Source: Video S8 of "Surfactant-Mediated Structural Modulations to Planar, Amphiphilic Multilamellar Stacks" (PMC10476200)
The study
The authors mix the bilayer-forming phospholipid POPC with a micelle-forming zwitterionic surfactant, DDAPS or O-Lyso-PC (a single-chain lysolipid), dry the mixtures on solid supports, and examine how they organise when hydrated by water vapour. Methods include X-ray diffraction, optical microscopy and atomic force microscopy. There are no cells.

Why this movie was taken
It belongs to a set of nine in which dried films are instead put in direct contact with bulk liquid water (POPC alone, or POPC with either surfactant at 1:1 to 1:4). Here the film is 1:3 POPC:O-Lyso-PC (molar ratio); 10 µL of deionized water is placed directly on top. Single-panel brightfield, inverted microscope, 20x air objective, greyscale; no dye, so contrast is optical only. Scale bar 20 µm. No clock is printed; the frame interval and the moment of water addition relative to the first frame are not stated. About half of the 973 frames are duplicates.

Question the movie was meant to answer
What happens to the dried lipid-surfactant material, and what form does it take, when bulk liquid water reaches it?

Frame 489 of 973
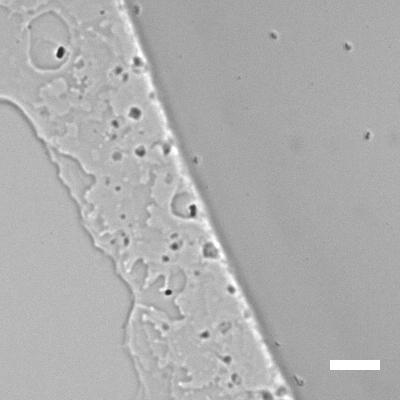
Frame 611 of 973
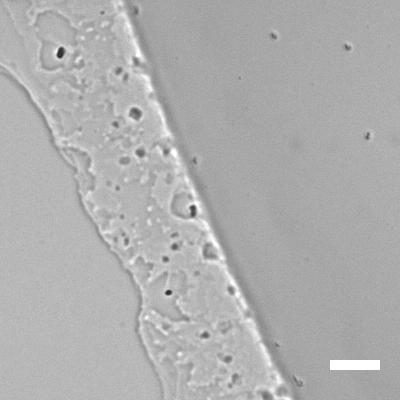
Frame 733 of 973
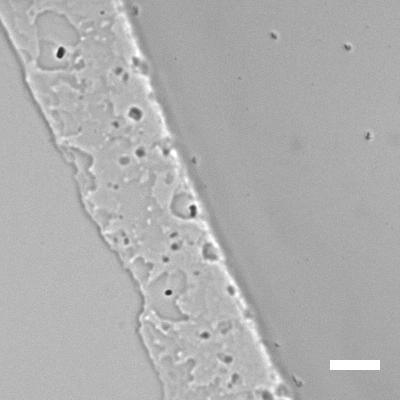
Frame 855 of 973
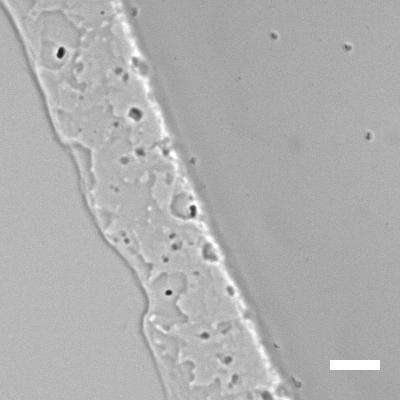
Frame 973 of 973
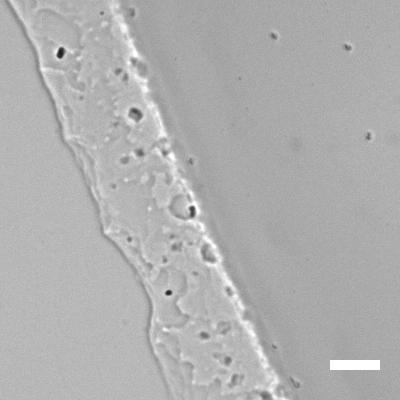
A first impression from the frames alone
Film edge spreads and recoils in a burst, then again in isolated pulses. Seen: the edge swings outward and back at least four times, roughly every ten frames near 497-531, and again near 777 and 857, while grains stay fixed. Simple dissolution or steady drying would not reverse. Inference: pulses of moist air, even from an operator's breath or from handling, may swell and spread a hydrated lipid layer that shrinks on drying. An unsteady drop or vibration could also drive it. An intrinsic oscillation, such as swelling and surface-tension flow coupled to pinning, would be the more novel option. Half the frames are duplicates, so the period needs care.

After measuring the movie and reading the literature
Drying lipid film edge jumps, smooths and resticks
Beside a probable water drop, the edge of a thin lipid film stays almost stuck for long periods, then briefly moves and turns smooth, twice clearly creeping outward and pulling back; passing changes in air moisture could explain this, but nothing in the movie tests the cause.

What causes these movements is untested: no humidity record, clock or sealed control exists. What moves is now well measured.

After the stage is moved, the movie shows a textured lipid strip between a bright straight rim, probably the edge of the water drop, and a bare-looking area. Its outer edge retreats toward the rim in bursts: three windows covering 12% of this part of the movie hold about half of the retreat.

The first reader's description is partly right. Of the three episodes named, two are true reversals. The edge moves out by a median 0.7 px at 777 and 2.8 px at 857, then falls back past its starting place; quiet tracking noise is 0.07 px. The burst near 497-531 is instead a staircase retreat of 7.8 px, about 3 µm, with outward ticks of only 0.1-0.2 px. Six grains, three on each side of the rim, stay within 0.15 px at the two reversals, and an injected shift was recovered. Stage drift is therefore excluded.

Two things were missed. The edge becomes smoother in all three episodes, though it clearly roughened again after only one. And at 777 and 857 the inner rim moves outward together with the outer edge.

Among five other movies opened, three show a rim beside film. Only S7, the 1:2 O-Lyso-PC mixture, clearly repeats the behaviour: 13 switches of film state against 3 in its wet-side control, with no dominant period. S9 has one switch, as does its control. S5 has one large event that is probably refocusing.

The likeliest account, at a little under even odds, is that passing changes in moisture or air flow soften a pinned film, which shifts and then sticks again. The main rival is the drop itself: the rim moves too, and in S7 rim brightness follows the film, while rim position is only borderline. These cannot be separated here. Plain stick-slip could explain the staircase but not the reversals. A self-driven cycle is possible but disfavoured by the irregular timing.

The source text, supplement and Figure S3, the one figure of this experiment, describe only dissolution. Figure 8 is a cartoon of vapour hydration. The nearest paper opened already reports that lipid patterns on glass are sensitive to humidity and can spread and reform when it rises. What is left as new is the reversible, ratchet-like edge motion of a lipid-lysolipid strip beside a drop, seen in two movies of one study under uncontrolled air.

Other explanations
1. Drop-driven pulses (a disturbed or evaporating drop pushes fluid, or vapour, through the rim). For: rim moves with the edge at 777 and 857 and S7 rim brightness correlates with film motion at (lag 0 or near it not separately resolved) the whole-record level. Against: S7 rim position is only borderline; no lead of rim over film was shown. About 0.3. 
2. Passive stick-slip in steady drying. For: explains the staircase 497-533. Against: does not explain outward motion at 777 and 857. About 0.12 for the set, higher for the burst alone. 
3. Intrinsic oscillation. For: four steps about 10 frames apart. Against: tiny reversals there, irregular later pulses, no dominant S7 period. About 0.05. 
4. Drift, focus or splice. For: a block containing the moving rim gave 0.5-0.8 px at 857. Against: six grains fixed within 0.15 px at the pulses, with an injected control recovered; no visible blur at 777 or 857, unlike the refocus at 365. About 0.03. Remaining about 0.05: other.

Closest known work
Nearest: PMC6572014, opened by keyword. Phospholipid ink on glass; it states that hydration changes ink phase state and viscosity, that lipid patterns are generally sensitive to humidity, and that a falling humidity ramp was used to prevent spreading and reformation when humidity rises. Same: humidity-driven spreading of lipid on glass. Left as new: reversible out-and-back edge motion with smoothing and net retreat, in a lipid-lysolipid strip beside a water drop, if humidity is the cause. 
PMC5827038, opened by keyword: surfactant-containing drop with film on water; drop and film edges expand together and recoil in regular pulsations. Differs: liquid support, volatile solvent, fast and regular. 
Abstracts only: PMC4667246 and PMC10515150, PMC12593366, PMC12044696.

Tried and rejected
Four out-and-back swings in 497-531: rejected, a stepped retreat. Outer edge only: rejected, the rim moves. Drift: rejected. Regular oscillation: not supported in S7. Recurrence in S9: not found. 
Failed measurements: the grain windows in checks used contact-sheet coordinates, so several were not centred on grains and are not relied on; the registration in a check diverged and failed its injected control; a check replaces them. Interior texture showed no clear fall in the pulses; dark objects at 863-865 raised it and are unidentified. Some roughness spikes at 570-770 are tracker switching. Seven searches covering drying, spreading, humidity and stick-slip gave no report of reversible edge pulses in drying phospholipid-surfactant films; six are cited, and the count of searches is six.

